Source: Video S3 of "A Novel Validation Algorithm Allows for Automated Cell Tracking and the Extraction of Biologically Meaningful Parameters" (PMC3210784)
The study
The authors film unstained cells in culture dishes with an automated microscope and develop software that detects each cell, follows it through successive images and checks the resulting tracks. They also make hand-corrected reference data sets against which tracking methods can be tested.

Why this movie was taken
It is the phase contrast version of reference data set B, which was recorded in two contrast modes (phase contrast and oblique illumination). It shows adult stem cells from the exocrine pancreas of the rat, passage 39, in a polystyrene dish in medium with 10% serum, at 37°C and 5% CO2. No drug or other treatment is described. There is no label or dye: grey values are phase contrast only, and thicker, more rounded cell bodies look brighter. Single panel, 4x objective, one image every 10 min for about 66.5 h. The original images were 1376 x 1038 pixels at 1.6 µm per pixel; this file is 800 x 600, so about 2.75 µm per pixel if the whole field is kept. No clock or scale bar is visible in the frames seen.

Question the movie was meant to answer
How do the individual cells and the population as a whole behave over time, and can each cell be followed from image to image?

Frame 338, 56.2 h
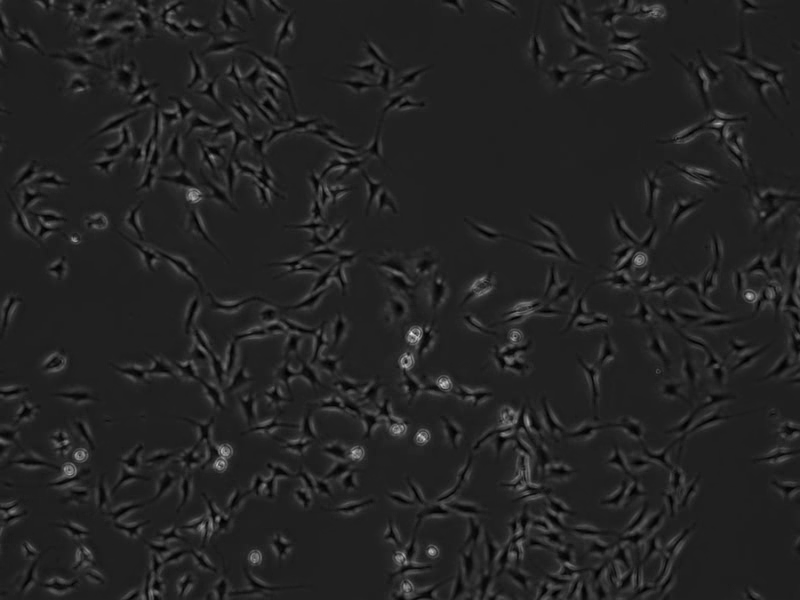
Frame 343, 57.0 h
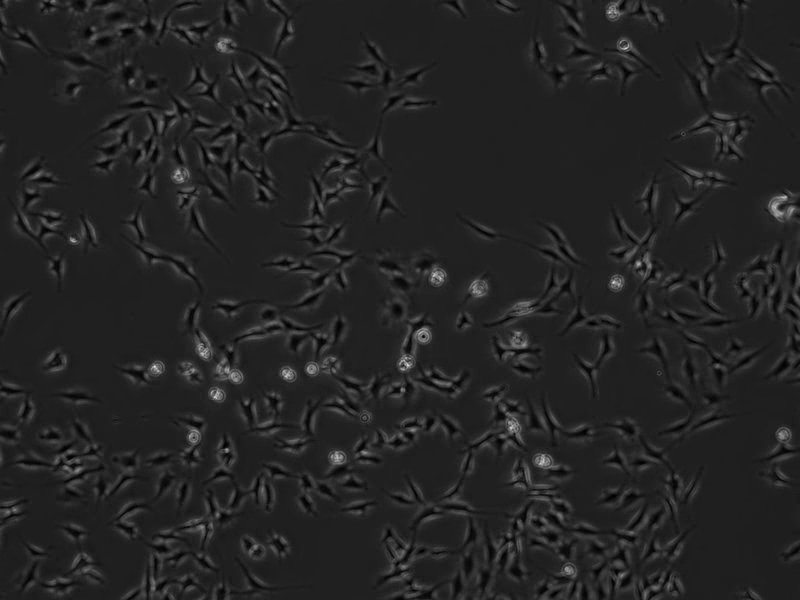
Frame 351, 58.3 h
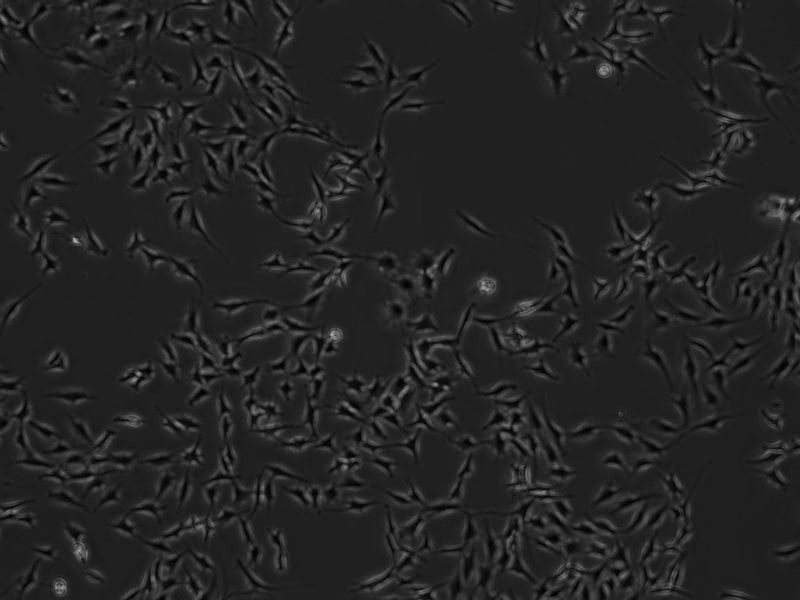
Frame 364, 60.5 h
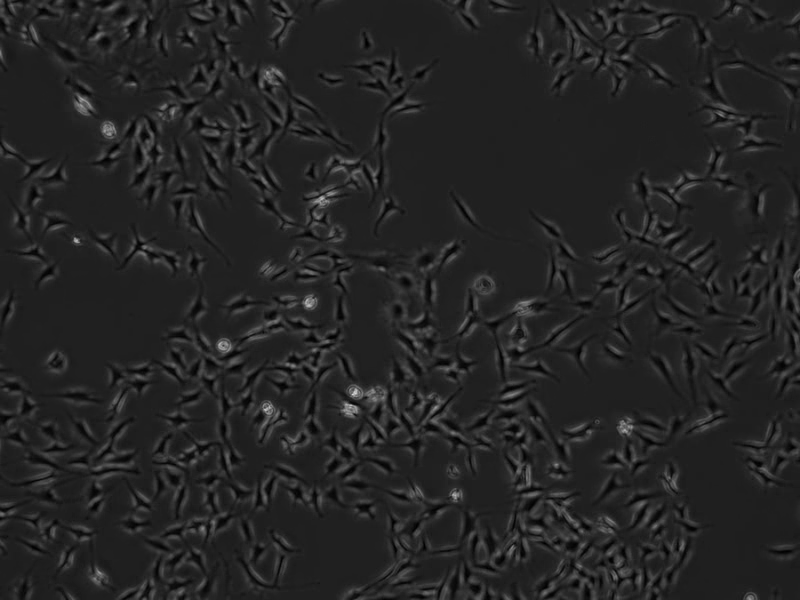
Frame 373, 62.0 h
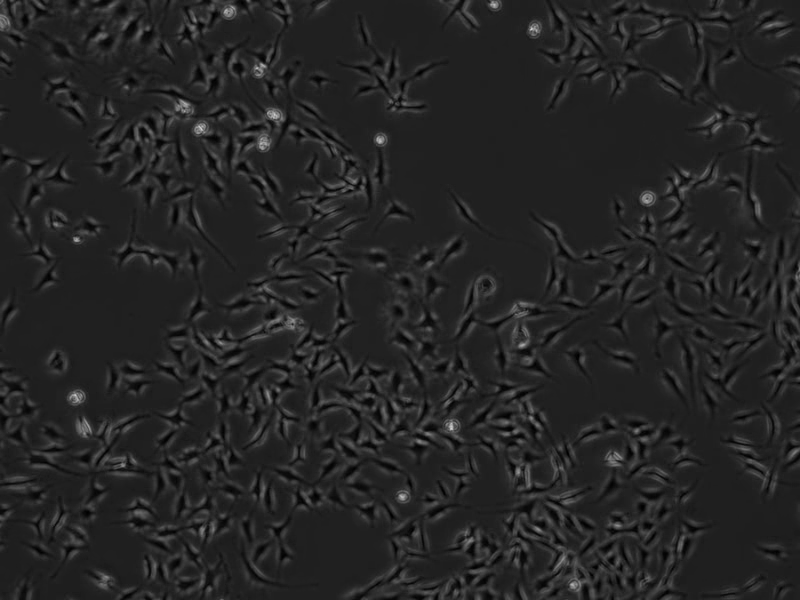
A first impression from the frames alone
One family splits: upper cells change shape and stop just as their lower relatives re-enter mitosis. Seen: at 54.3-55.0 h the sheaf still reads as aligned spindles. By 56.2 h several upper members have compact dark centres with diffuse halos, while lower members are spheres. Four upper cells keep that form to 66.5 h without visible division, about 18-20 h after birth at 46-48 h, in a family that cycled in 9-12 h before. Inference: the change falls about when their own mitosis was due, so it may mark a skipped mitosis, endoreplication or a G2/G1 exit rather than slow drift into quiescence. The neat upper/lower split could mean that one sub-lineage stopped together. In phase contrast alone the cells could be flat or thick; the notes report large, bright, round bodies in the oblique recording.

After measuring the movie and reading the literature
One branch of a cell family stops dividing
In one family of eight cells, all four granddaughters of one cell went 19 to 20 hours without dividing, until the film ended, while all four granddaughters of its sister divided after about 11 to 12 hours.

What could not be tested comes first: there is no independent repeat, no DNA or cell-cycle marker, no film beyond 20 h of age, and no access to the authors' lineage tracks. The finding rests on one family.

The first reader saw this family divide its fate: upper cells changed shape and stopped while lower relatives divided. I traced it cell by cell in phase contrast and in the oblique recording of the same field. The founder divided at 21.5 h into A and B, each giving two daughters and four granddaughters. Four of four B granddaughters divided at about 11-12 h of age. Four of four A granddaughters showed no division up to the end, 19-20 h after birth. The brightness measure used for this found mitosis in three of the four dividing B cells; the fourth track was lost and its sphere was seen by eye. The split follows lineage rather than height, since the upper right cell belongs to B and divided.

The suggested cause fares less well. Two A cells became compact at about 54 h, only 6.5-8 h after birth, and two at 57-58 h, so the change did not mark a mitosis that was due. The dark centre with a halo is no sign of arrest: the mothers had it just before they divided. At a matched age the A cells showed smaller bright cores than B cells, which speaks against endoreplication. But two of them had begun as large as B cells and then shrank, perhaps by flattening, and by the end A cores approached the smallest pre-mitotic B values. Endoreplication is therefore disfavoured, not excluded.

The mothers of the stopped cells had cycled more slowly (12.7, 13.7 h against 10.8, 11.2 h). A delay or stop passed down the branch is the leading reading, at about 40%; shared position follows at 30%, because the four cells lie together. Chance is possible too: a perfect split has odds of 2 in 70, but the family was chosen after the fact, and other non-dividers appear in the field. Permanence is unknown, as 20 h cycles occur at confluence in data set A (Fig. 11). One other family in the field mostly divided on schedule.

The paper reports symmetric siblings and late lengthening, not this family, in the parts I read. Branches interrupted by resting cells are known from stromal colonies, as are joint stopping of sisters and non-dividing daughters of slow cells. This is a new case of a known kind.

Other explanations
1. Shared position or contact, about 30%. For: A cells are neighbours in one flat patch. Against: B1b, beside A1b, divided; A cells border empty ground; an isolated 'fan' of cells nearby kept increasing in number.
2. Chance clustering of ordinary non-dividers, about 12%. For: 18 of 160 interior cells carried from f287 to the end never showed a sphere, three of them A cells, with swaps; a dark-centred cell near (265,314) shows no division in the frames viewed from f198 to f400, its sister unknown. Against: 4 of 4 in one branch.
3. Skipped mitosis, endoreplication or G2 exit (first reader), about 12%. For: the due time passed; cores enlarged late, to 146-176 px, near the smallest pre-mitotic B values. Against: A cores were 110-147 px when B cells were dividing, and two of four changed shape at 6.5-8 h, not at the due time. No DNA measure, so not excluded.
4. Tracking swap or immigrant, about 4%. Against: divisions and cells followed in two contrast modes.
5. Other (local medium, damage), about 2%.
Slow cycle, quiescence, senescence and differentiation are outcomes that this film cannot separate.

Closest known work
Nearest opened: PMC13473582 (passages): bone marrow stromal colonies in phase contrast; within single trees some branches have many interruptions by G0 cells and others proliferate in balance, heredity left to a separate study. Same: branch-wise loss of division. Differs: human cells, 84 h criterion, 32 colonies. LEFT AS NEW: only this instance in a rat pancreatic line, with the mothers' cycle lengths.
PMC9708068 (passages): intestinal organoids; sisters jointly divide or stop (97% symmetric ignoring death), cousins less so, set through the mother. Same: joint stopping. Differs: differentiating tissue.
PMC6447157 (passages): BMSC colonies, 16% senescent cells on average at day 4; asynchronous twins, which live longer, have more senescent daughters. Same: slow mothers before stopped daughters. Differs: criterion of days.
PMC6299096, PMC7018508 (abstracts only): lineage correlations of fate and cycle length.
PMC5364389, PMC10359942 (abstracts only): mother history, through p21, biases daughters to arrest; untested here.

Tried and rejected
Upper/lower split: rejected (B1b divides). Synchronous shape change at the due mitosis: rejected (staggered f321-350). Dark centre and halo as a mark of arrest: rejected (A1 and A2 showed it, then divided). Endoreplication: disfavoured by core area, not excluded. 'A cells grew poorly': weakened to smaller cores at a matched age, because A1a and A1b first shrank from B-like values. Whole-field rate of non-dividers: only 160 of 232 interior cells linked to the end, with swaps, so no rate is claimed. Detection counts 260 (f280) to 671 (f400) include immigration. Automatic mitosis control missed B2b. S5 sheet too coarse.

